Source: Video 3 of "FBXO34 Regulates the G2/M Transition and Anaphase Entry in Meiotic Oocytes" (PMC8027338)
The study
The authors deplete or overexpress FBXO34, a possible adaptor of SCF ubiquitin ligases, in oocytes from 6–8-week-old ICR mice, and test what it does in meiotic maturation.

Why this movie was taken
It is the control for a live-imaging comparison with FBXO34-overexpressing oocytes. Control oocytes were injected with MAP4-eGFP mRNA (green, spindle) and H2B-mCherry mRNA (red, chromosomes), incubated for 4 h, then released from IBMX, the inhibitor that holds them at the germinal vesicle stage, into M2 medium and filmed on a confocal microscope. One oocyte is centred in a boxed 3D view with axes in µm; others are cut off at the edges. The grey image is probably transmitted light (not stated). The figure legend gives one image every 30 min; the printed clock runs from 0 to 14 h 30 min, although the caption says about 10 h. Scale bar 20 µm.

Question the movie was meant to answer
How do the spindle, the chromosomes and the cell change over time in control oocytes after release?

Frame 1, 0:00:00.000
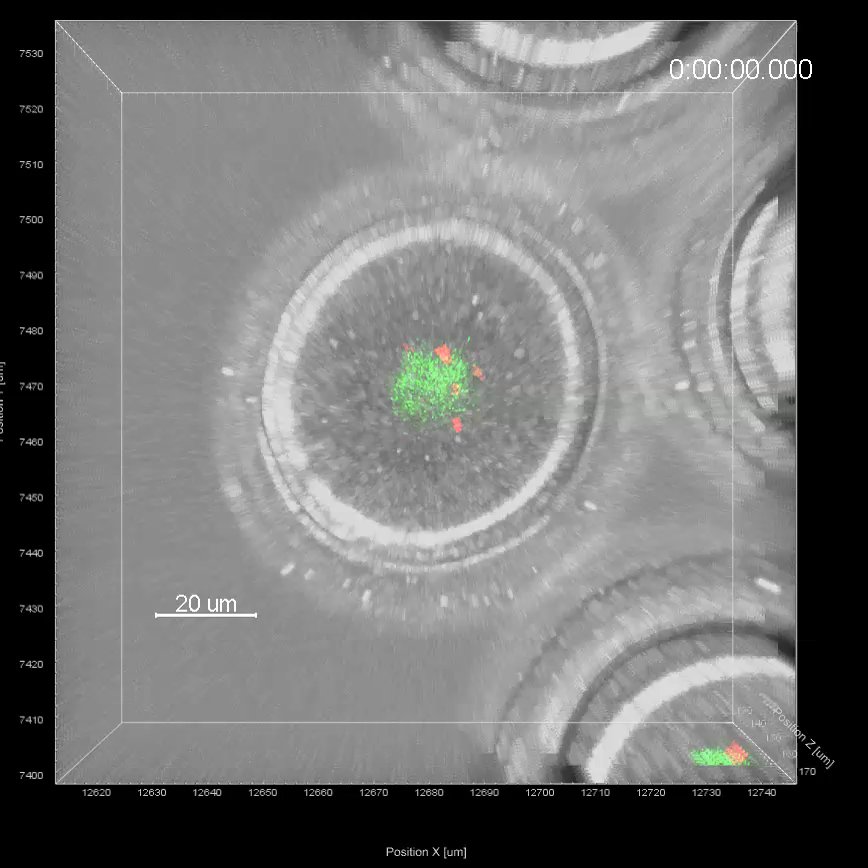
A fully grown mouse oocyte sits inside its zona pellucida, carrying MAP4-eGFP on its microtubules and H2B-mCherry on its chromosomes. In the ovary, high cAMP and PKA activity hold CDK1 in check and keep such cells in prophase I. IBMX mimics this by blocking cAMP breakdown, and washing it out lets CDK1 rise and the germinal vesicle break down. Mouse oocytes lack centrioles, so many microtubule-organising centres and the chromosomes themselves build the spindle. Normally it becomes bipolar and moves to the cortex with help from actin. APC/C then triggers the destruction of securin and cyclin B, homologues separate, and a small polar body is cast off. This control sets the normal timetable against which excess FBXO34, a possible SCF adaptor, can be judged.

The oocyte has already resumed meiosis and is probably in early prometaphase I, so clock zero is unlikely to be the moment of release. No germinal vesicle is evident; instead, MAP4 marks a roughly 15 µm microtubule ball near the cell centre, without clear poles. Condensed chromosomes form separate clumps mostly around its edge, not yet aligned on a plate. The cell is still round, with no polar body visible.

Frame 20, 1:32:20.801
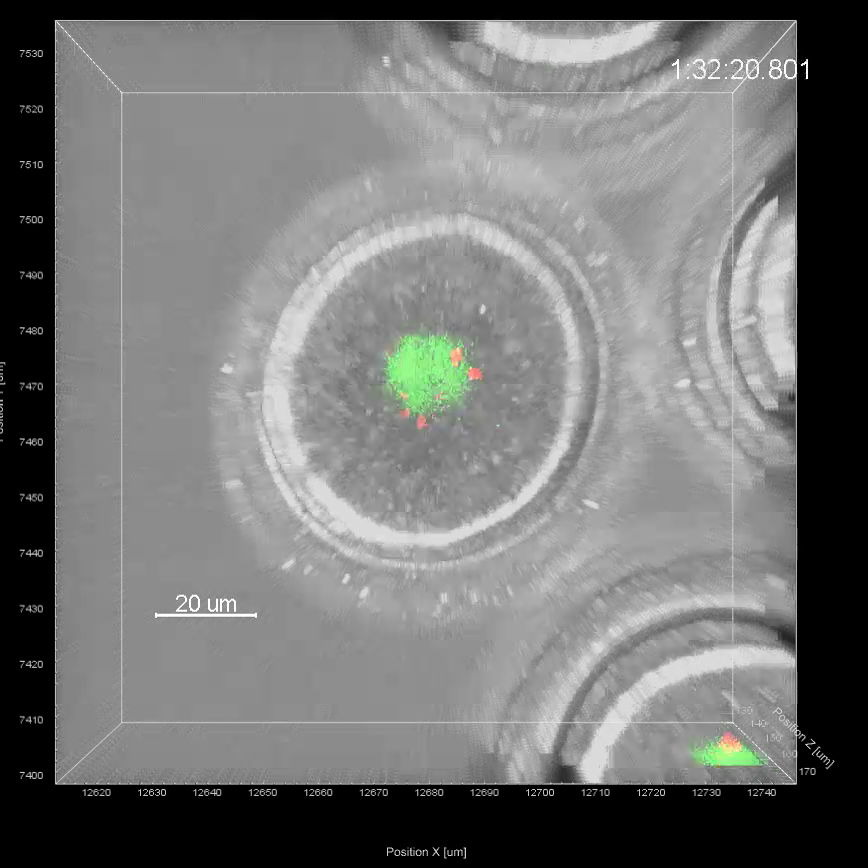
The oocyte is still in prometaphase I, packing more microtubules into its spindle before it has established two poles. MAP4 has become much denser, in steps over the interval, yet the ball remains about 16 µm across with no clear axis, so its microtubule mass has probably risen more than its size. Slowly climbing CDK1 activity and Ran-GTP made around the chromosomes are known to drive this growth in mouse oocytes. Continued translation of the injected mRNA could also add signal, and the neighbouring oocyte brightens too.

The chromosomes have shifted around the ball but remain as separate clumps mostly at its surface, with no plate. In other mouse oocyte studies, chromosomes are held at the surface this way before gathering into a belt, while kinesin-5 helps sort the organising centres into two poles. That slow sorting probably explains the delay here. The ball stays near the cell centre, so migration to the cortex has not clearly begun.

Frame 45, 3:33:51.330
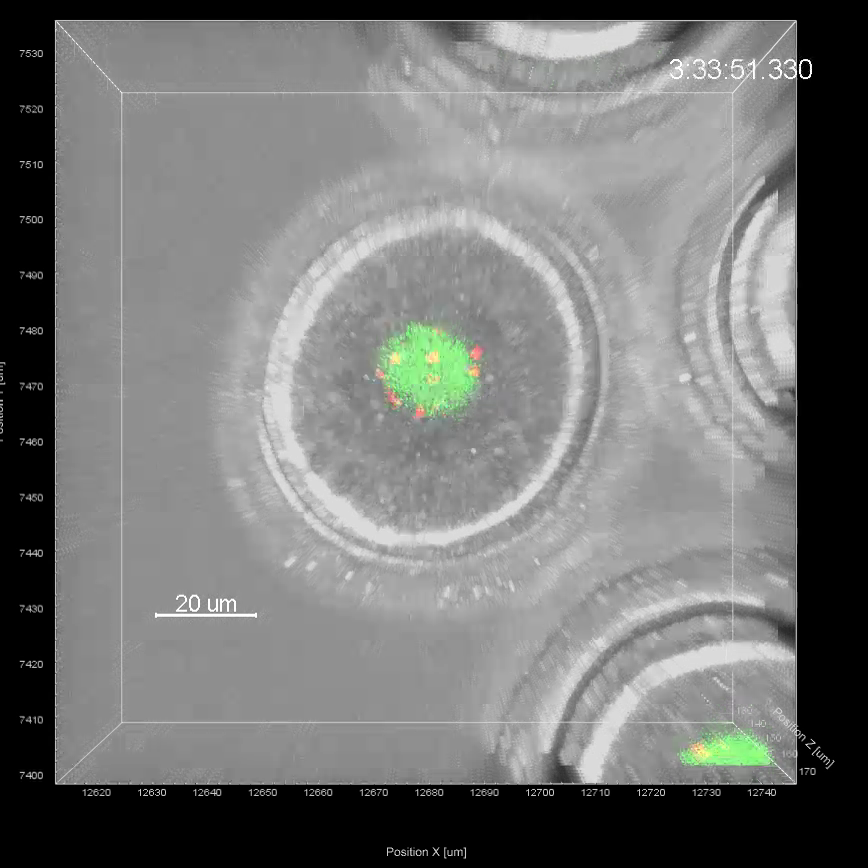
The oocyte is still in prometaphase I, two hours on, but its spindle has begun to lengthen in one direction. The MAP4 mass grows from about 17 to 20 µm along one diagonal while its width stays near 16-17 µm, so a nearly round ball (length to width about 1.05) has become a slight oval (about 1.2). Most of this comes in the last hour, from the image near 3:05 onward. In other mouse oocytes carrying the same two markers, the spherical spindle elongates gradually in this way as kinesin-5 (KIF11) slides antiparallel microtubules apart (PMC12457643). That is probably starting here, though a roll that turns a longer side into view could add to it. The mass also stays near the cell centre, with no migration evident.

The chromosomes keep changing position between time points. At first most sat around the rim; now several also overlie the mass, still as separate clumps, and they are scattered as widely along the new axis as across it. The first elongation therefore comes before any chromosome belt is visible. Motors are probably moving kinetochores and chromosome arms along microtubules, though rotation would also redistribute them, and in this projection overlying chromosomes could lie on the near surface rather than inside.

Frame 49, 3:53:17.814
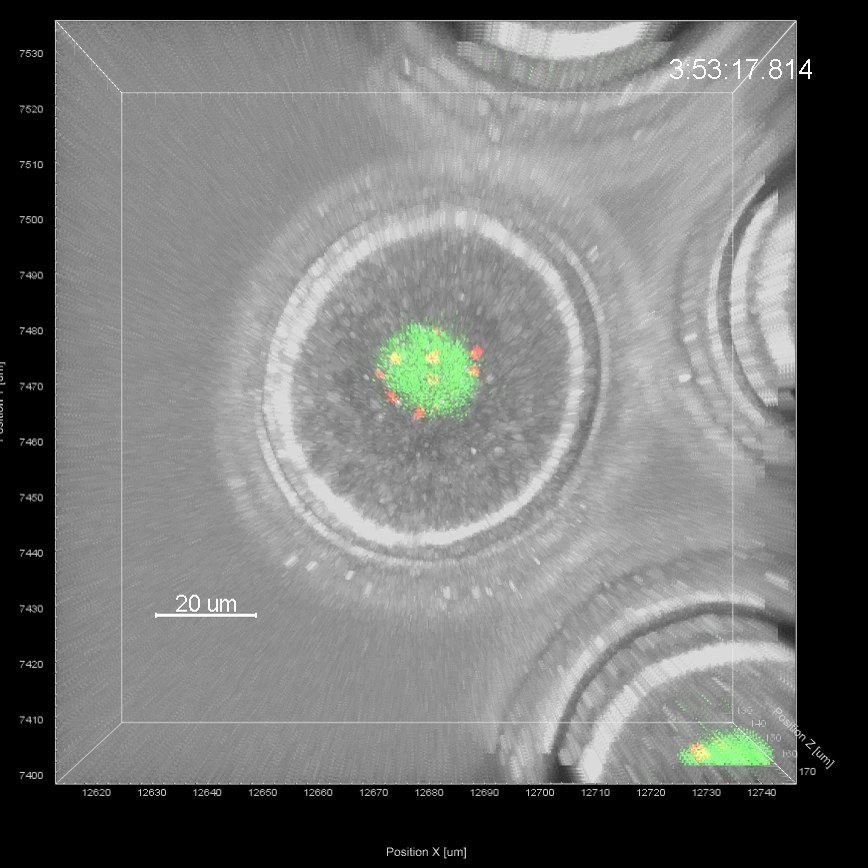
The oocyte shows no measurable progress over these 20 minutes and remains in prometaphase I. MAP4 still marks a slightly oval mass, about 20 by 17 µm, near the cell centre, and each H2B clump keeps its place at the rim or over the face of the mass. Distinct poles, a chromosome belt and a polar body are all absent.

This stillness should not be read as a pause in spindle assembly. With one image every 30 min, the clock readings from 3:33 to 3:53 probably all show the same acquisition, which would explain why even individual chromosomes and cytoplasmic granules hold position. Living prometaphase chromosomes would be expected to jostle as motors and growing microtubules push and pull on them. The interval therefore gives no information about how fast the spindle is elongating or how fast its organising centres are being sorted.

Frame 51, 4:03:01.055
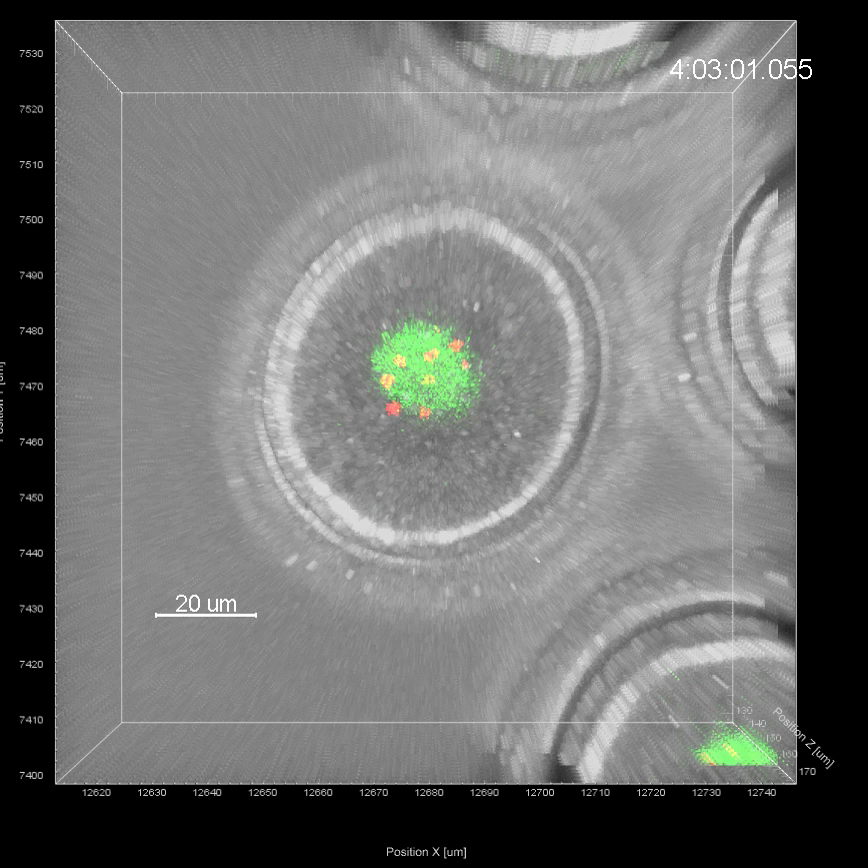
The oocyte is still in prometaphase I, and its chromosomes are now starting to gather across the axis along which the spindle is lengthening. The MAP4 mass has gained another 1-2 µm in length and less than 1 µm in width, along the same diagonal as before, and its outline is less even, with ragged bulges at the two ends. The H2B clumps draw closer together along this axis but stay just as widely spread across it, so they form a loose band between the bulges. Two chromosomes that sat at the rim lie 2-4 µm further in, with microtubules reaching beyond them.

Other work describes chromosomes moving over the spindle surface to the rim of the future equator, the prometaphase belt, while kinesin-5 sorts microtubules into two poles (PMC12457643), and this is probably the start of that. Growth along the same axis in successive images makes a simple roll less likely, although a roll could contribute. Two focused poles, a plate, cortical migration and a polar body are not evident.

The renewed movement after the still 20 minutes fits a new image in the 30-min series, so the change may have accumulated over about half an hour.

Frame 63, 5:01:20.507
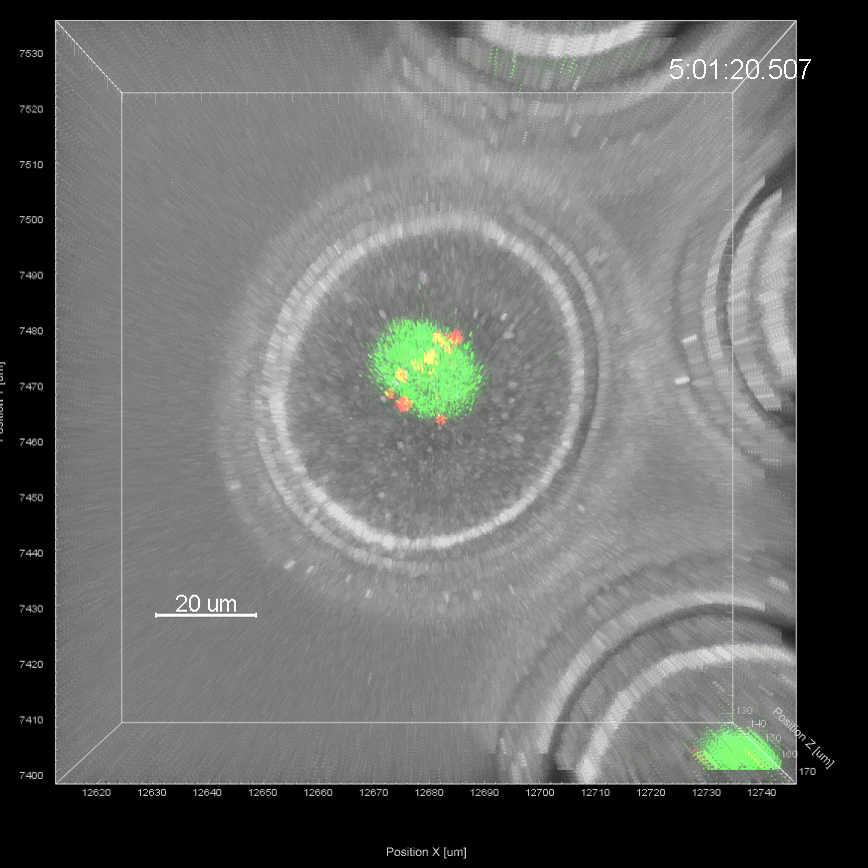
The oocyte now appears to be turning its microtubule mass into a bipolar spindle. MAP4 marks a denser, smoother oval about 24 by 18 µm, still lengthening along the same diagonal, and most chromosomes have gathered into an uneven band across that axis. This happened in two steps: by about 4:32 the mass had lengthened and the chromosomes had spread toward two opposite flanks, some sitting outside its edge; by 5:00 they had drawn into line across its middle. A simple roll could shift the clumps, but it explains less well why the band and elongation developed together about an axis that has held for roughly two hours, so the case for emerging poles is strengthened.

Kinesin-5 sliding and sorting of organising centres probably drive the elongation, while chromokinesins and kinetochore motors bring bivalents toward the equator. At least one chromosome remains at the rim well off the band, and the ends are still blunt, so this is prometaphase I rather than metaphase. The spindle stays near the cell centre, with no clear cortical migration.

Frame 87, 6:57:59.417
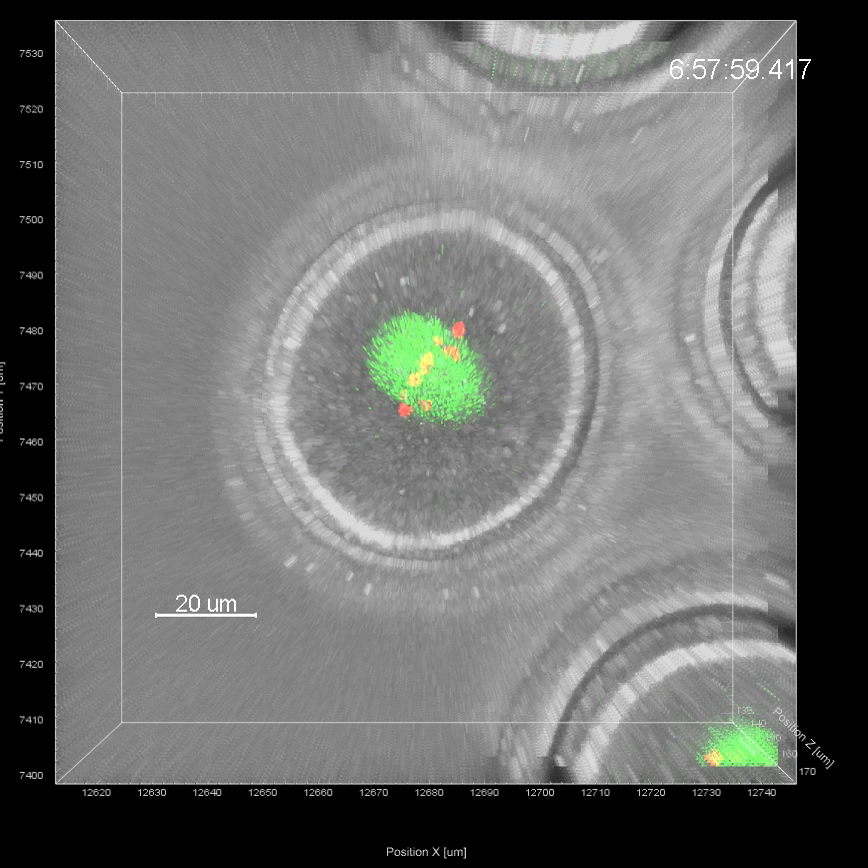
The oocyte has carried its spindle from doubtful to convincing bipolarity and is now in late prometaphase I, approaching metaphase. The MAP4 mass is a clear oval, roughly 2 µm longer along the same diagonal with little widening, as expected if kinesin-5 and pole sorting continue to push its two ends apart. The ends remain broad, which is typical of acentriolar mouse spindles.

Chromosome gathering was not steady. The band first loosened, with clumps spread along one flank, and then tightened in the last hour into a narrower line nearly perpendicular to the long axis. The earlier rim straggler has probably drawn in toward it. This fits repeated attachment and release at kinetochores, with Aurora kinases correcting faulty links, although a slight roll could contribute.

A few bivalents still lie off the line, and one sits just beyond the spindle edge, so alignment is incomplete and the checkpoint probably still restrains APC/C. The spindle has not moved clearly toward the cortex.

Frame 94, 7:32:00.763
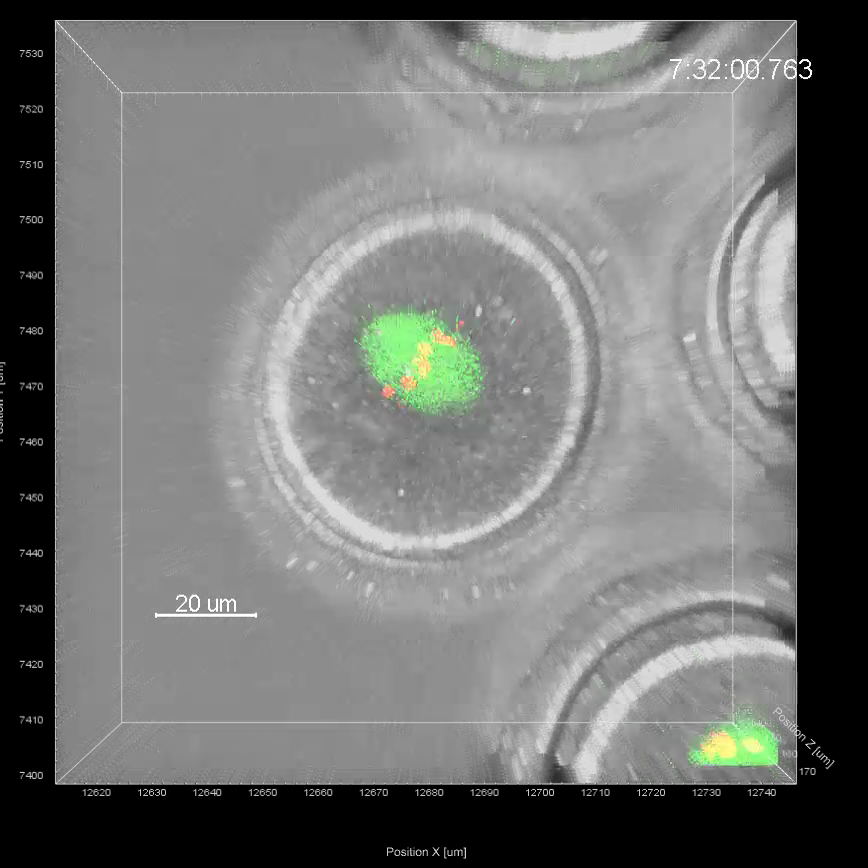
The oocyte is completing chromosome congression and now sits near metaphase I, and its spindle has made a first clear move off-centre. The whole MAP4 spindle has shifted about 2 µm along its long axis, all in the image near 7:30, while the cell outline stayed still to within about 0.2 µm. Earlier wobble was under 1 µm, so this is probably the start of actin-driven migration, though one step cannot establish it. The spindle has lengthened by only about 1 µm at unchanged width, so pole separation is now slow, probably because outward sliding by kinesin-5 is nearly balanced by inward forces and microtubule turnover.

Most bivalents already lie close to the equator. The middle H2B clumps lost their straight line at about 7:00, then closed into a more continuous row by 7:30, while the overall spread along the spindle hardly changed. A clump about 4 µm off the equator has drawn into the row. Release and re-attachment at kinetochores probably explains this, though a slight roll could contribute. The bivalent just beyond the spindle's opposite flank has shrunk to a speck, so it may have moved inward or behind the microtubules. Full alignment is not proven, and nothing shows homologues separating.

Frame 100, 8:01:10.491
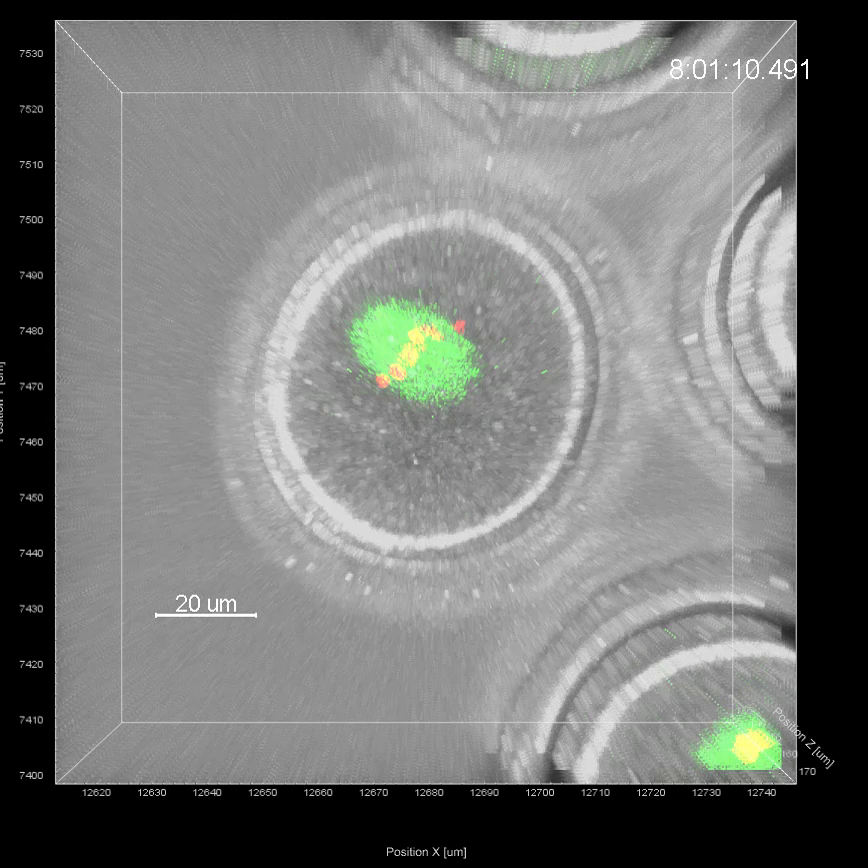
The oocyte is continuing spindle migration while most of its metaphase I plate tightens. The whole MAP4 spindle has moved another 2-3 µm relative to the stationary cell outline, in the same general direction as its previous 2 µm shift, lengthening by about 1 µm. Two steps the same way make migration much more likely than random drift, although the leading pole is still roughly 10 µm from the cortex. In other mouse oocyte studies, formin-2 and Spire build the actin network that drives this movement, preparing for a small polar body.

Most H2B clumps have closed into a straighter, more continuous line across the spindle, probably through kinetochore forces and corrected attachments. The bivalent beyond its edge is conspicuous again and now lies about 5 µm from the equator toward one pole, so its earlier shrinkage did not mean it had joined the plate. One such straggler need not block anaphase, because the response of the mouse oocyte checkpoint to a few misaligned chromosomes is weak (PMC3898714). No homologue separation is visible. The shift appears only at the latest image, so its speed within the half hour is unknown.

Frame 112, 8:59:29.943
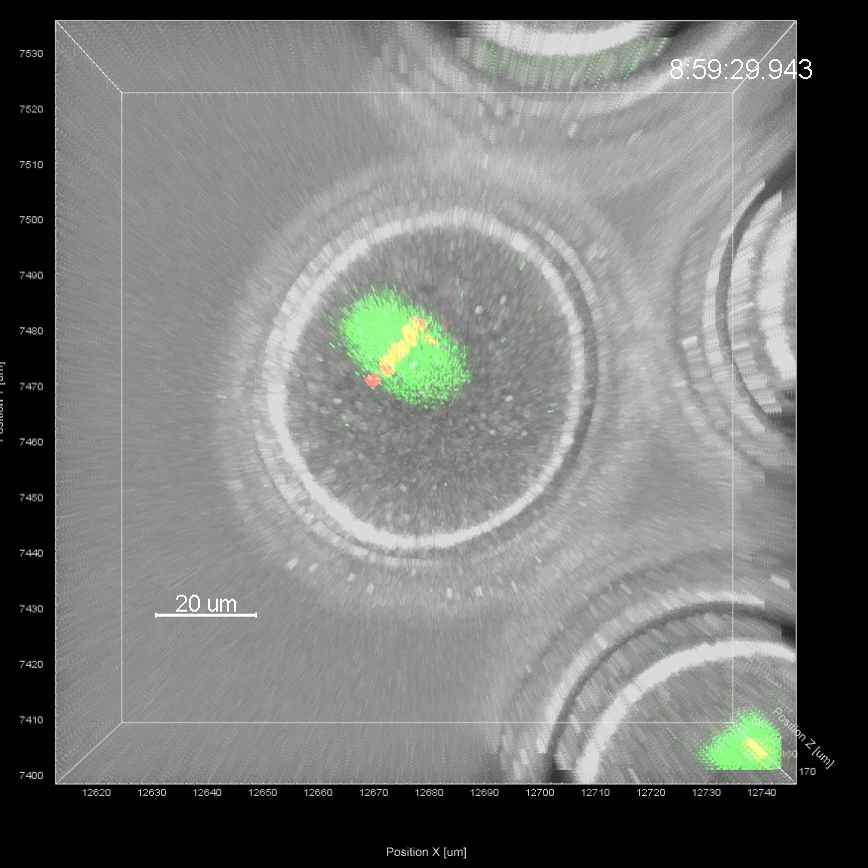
The oocyte is now in metaphase I or very close to it, and its spindle has moved further toward the cortex. The MAP4 spindle has shifted about another 2 µm toward the same side of the cell and lengthened by about 1 µm, so its leading pole gained most and now lies roughly 8 µm from the cell edge. Three shifts the same way within a stationary outline make migration the best reading. Actin is probably pushing it; elongation and a slight tilt of the spindle also carry the leading pole outward.

The bivalent that stood outside the spindle, off the equator, is no longer seen there, and the other H2B clumps form a tighter, straighter plate with a short spur near one end. It has probably been drawn in by kinetochore motors, although microtubules could hide it, as may have happened before. One clump persists at the opposite flank, but it lies within about 1 µm of the equatorial line, so in this view it looks like the outer edge of the plate rather than an unaligned chromosome. No homologues separate.

All this appeared in one step by 8:30, and the oocyte then showed no clear change, probably because those readings share one acquisition.

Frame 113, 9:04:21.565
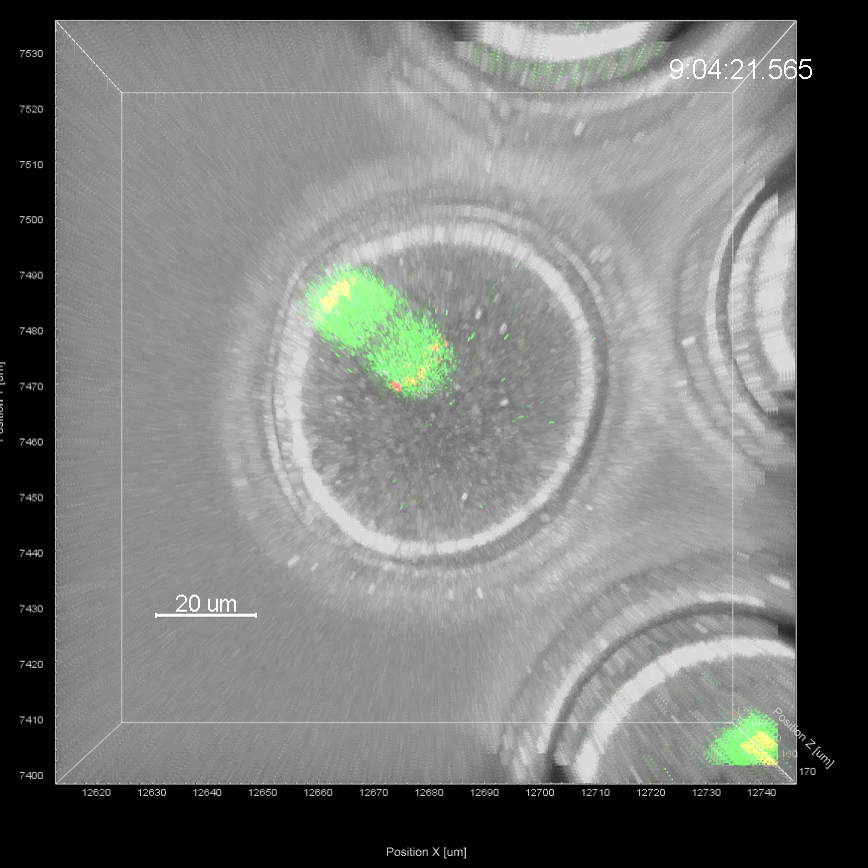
The oocyte has entered anaphase I: its single metaphase plate has split into two H2B sets roughly 20 µm apart, one near the cortex and one deep in the cytoplasm. APC/C has probably destroyed securin and cyclin B, freeing separase to cut the cohesin on chromosome arms so that homologues part. MAP4 now marks a spindle about 6 µm longer, with a slight waist between the sets, consistent with anaphase sliding. No H2B clump is seen trailing between the sets. The inner set carries a clump at its flank, possibly one half of the bivalent that sat at the plate's edge, though its partner cannot be picked out. The inner set's weaker H2B probably reflects overlying microtubules or depth.

Migration and elongation together have brought the leading pole from about 8 µm away to the cell edge, where the outline bulges slightly and the cell has drawn back from the zona alongside. This is probably the start of polar body extrusion, but no furrow has closed. The split is unlikely to have taken five minutes; it could have developed at any point in the roughly 30 min between acquisitions.

